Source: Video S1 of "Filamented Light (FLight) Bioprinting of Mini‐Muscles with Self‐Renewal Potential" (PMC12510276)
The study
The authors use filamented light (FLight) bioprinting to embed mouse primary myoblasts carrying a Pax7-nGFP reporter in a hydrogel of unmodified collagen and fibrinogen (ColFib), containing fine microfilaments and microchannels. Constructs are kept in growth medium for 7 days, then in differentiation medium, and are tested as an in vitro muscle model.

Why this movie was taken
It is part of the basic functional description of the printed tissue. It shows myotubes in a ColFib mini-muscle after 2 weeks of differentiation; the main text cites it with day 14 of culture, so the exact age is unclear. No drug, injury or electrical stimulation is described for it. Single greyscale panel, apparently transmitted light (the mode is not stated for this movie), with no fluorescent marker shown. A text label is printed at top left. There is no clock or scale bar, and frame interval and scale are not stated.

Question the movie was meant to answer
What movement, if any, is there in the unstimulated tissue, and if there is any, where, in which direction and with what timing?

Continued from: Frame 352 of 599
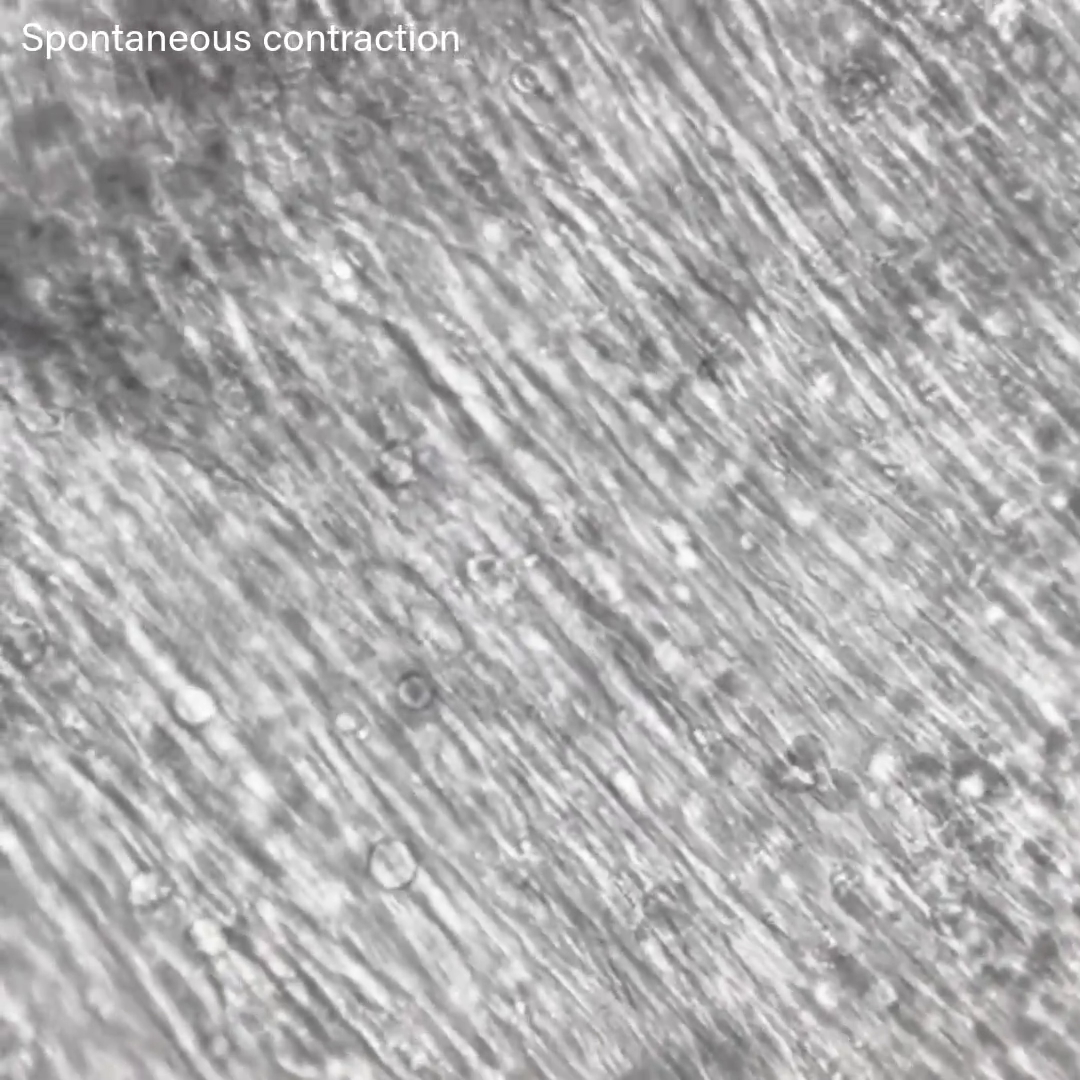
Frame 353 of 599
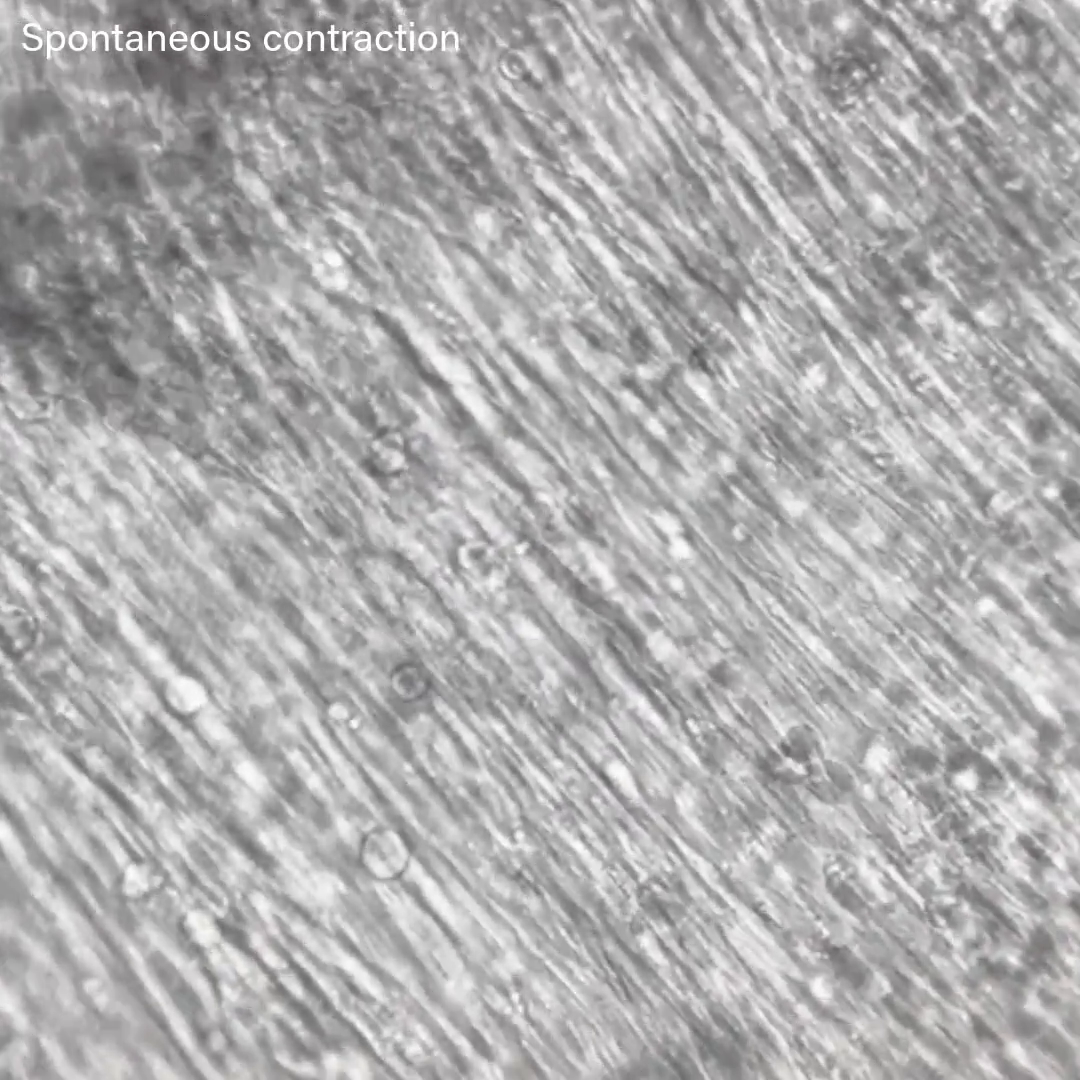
The tissue is probably partway through relaxing from its last twitch. Myotubes and embedded rounded bodies shift toward the darker corner along the strand axis in a single frame step. Tissue near the corner moves about a third of a large rounded body's diameter, the far end nearer a quarter, so the strands lengthen by about 0.7 percent, as expected if crossbridges are releasing their hold and stretched matrix is restoring length.

The size of the jump is probably not physiological. The tissue had already returned to within a short distance of this position just before the previous frame, which seems to show an earlier state out of order. Measured from that point, the return continues at the usual pace. I therefore cannot infer a slow-then-fast relaxation or uneven yielding of sarcomeres here. Widely separated strands return together, so mechanical and electrical coupling remain indistinguishable.

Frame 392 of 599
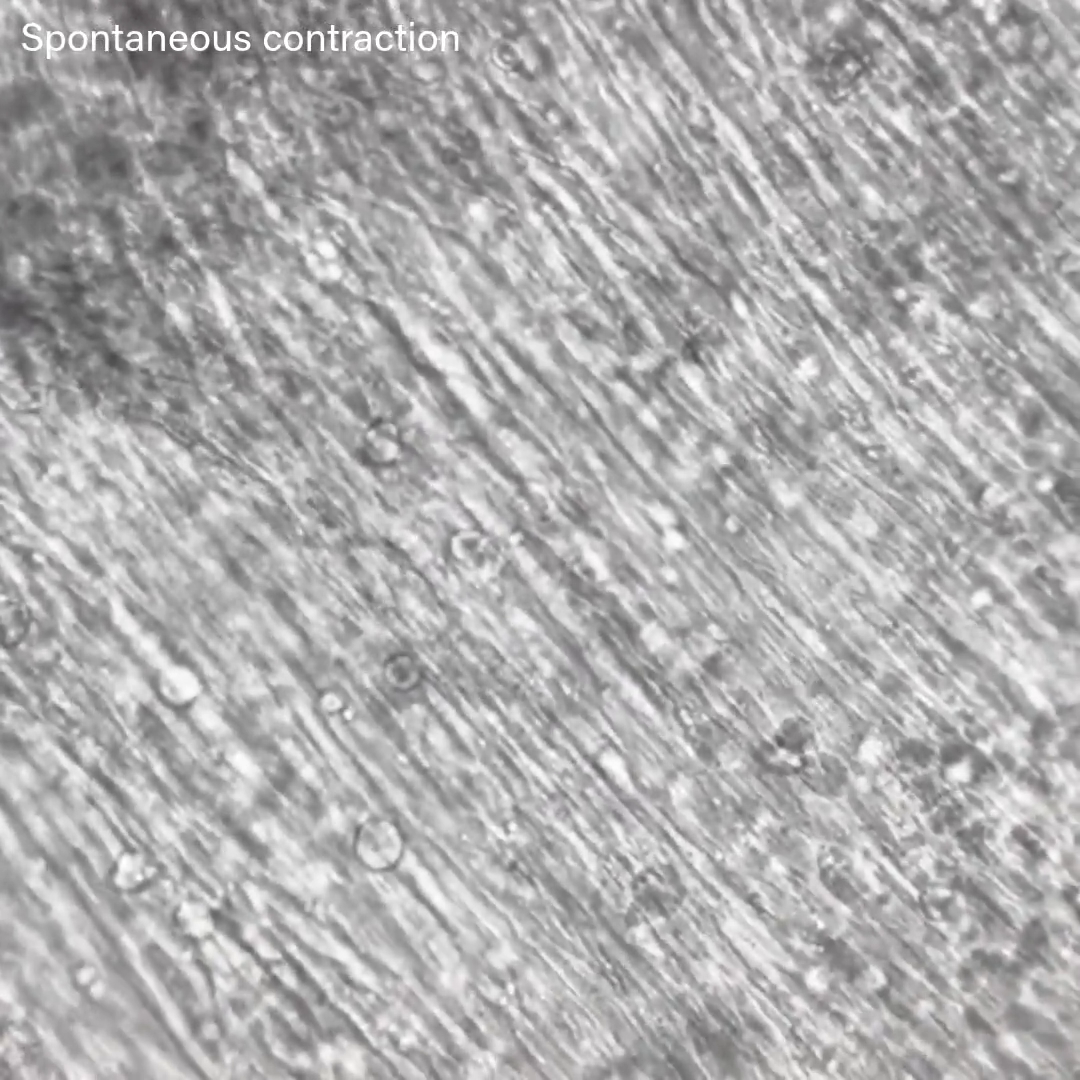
The tissue finishes relaxing, then probably twitches twice, the second time before it has fully recovered. Myotubes and rounded bodies settle toward the darker corner and spring away along the strand axis by about half a large rounded body's diameter. They return about three-quarters of the way, are pulled out again a little further than before, then come back to nearly the same settled position. Some steps look uneven because occasional frames are repeated.

The incomplete recovery fits a second firing while calcium is still being cleared. The second pull ends about a tenth further from rest, which is modest summation: full addition onto the remaining displacement would have carried it further still. Perhaps calcium release was smaller the second time, fewer myotubes fired, or stretched matrix limited the travel. The full return afterward argues against a lasting rise in tension.

Neighbouring strands again move together. Since the previous frame the far end has moved about four-fifths as far as tissue near the corner, a slight lengthening in keeping with relaxation.

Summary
Mouse myotubes, fused inside an aligned collagen-fibrin gel, twitch repeatedly along their length without any described stimulus. Probably their membranes fire spontaneously, calcium engages the crossbridges, and the myotubes pull on shared matrix; calcium reuptake and matrix recoil then restore the tissue. No calcium, voltage or sarcomere signal is shown, so this mechanism comes from muscle biology generally.

The tissue makes about twenty outward pulls in frames 1 to 392. Some stand alone, as at frames 18, 102, 128, 178 and 196. Others come before relaxation is complete: pairs peaking near frames 41 and 52, 72 and 84, and 367 and 381, and a train of four near frames 216, 230, 241 and 255. The longest clear rests precede the pulls at about frames 122, 171, 276 and 306. The apparent holds at about frames 151-158 and 280-286 are near-identical repeated images, and frame 352 is probably out of order, so none of these shows muscle behaviour. From frame 393 the file replays frames 1-207 and adds no new observations.

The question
The movie answers most of it. Unstimulated tissue moves repeatedly: myotubes and embedded bodies travel together along the strand axis, away from the darker corner and back, across the whole view. Each excursion from rest is roughly half to two-thirds of a large rounded body's diameter. Tissue near that corner travels furthest and the far end about seven-tenths as far, so the outward phase shortens the strands by 1.2 to 1.5 percent and is probably contraction; rigid stage drift would not produce this. After a rest, the outward phase typically takes about seven frames and the full return about twelve to nineteen. Pulls are mostly 11 to 28 frames apart, typically 18 to 20, so they are frequent but irregular; without a clock no rate can be given. A companion recording of the same kind of construct shows untreated tissue swinging and a construct 2 hours after cardiotoxin essentially still, which supports living muscle as the source. Which myotubes generate force, and whether they are electrically coupled, remains unanswered.

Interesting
1. The tissue slides much more than it shortens: even the far end moves about seven-tenths as far as the corner. Shortening probably continues beyond the far end, where anchorage may be firmer. I am moderately sure; whole-construct imaging with displacement tracking and beads in the gel would test it.

2. Pulls that begin before recovery usually reach further than the one before, by about a tenth to a quarter, although the last of the four-pull train did not. This looks like incomplete twitch summation in an unfused train. The pattern is fairly sure, the cause is not: firing in bursts, recruitment of more myotubes or gel mechanics could contribute. Simultaneous calcium and force recording, with tetrodotoxin to block sodium channels, would test it.

3. Widely separated strands move almost together, with the far end and one flank delayed by less than one frame. Cultured rat myotubes can fire near-synchronous bursts and appear electrically coupled (PMC5095645), so coupling is possible here, but shared matrix would also drag neighbours together and row-by-row camera readout could create such a delay. My confidence is low; fast calcium or voltage imaging while myosin is blocked would separate electrical spread from mechanical dragging.

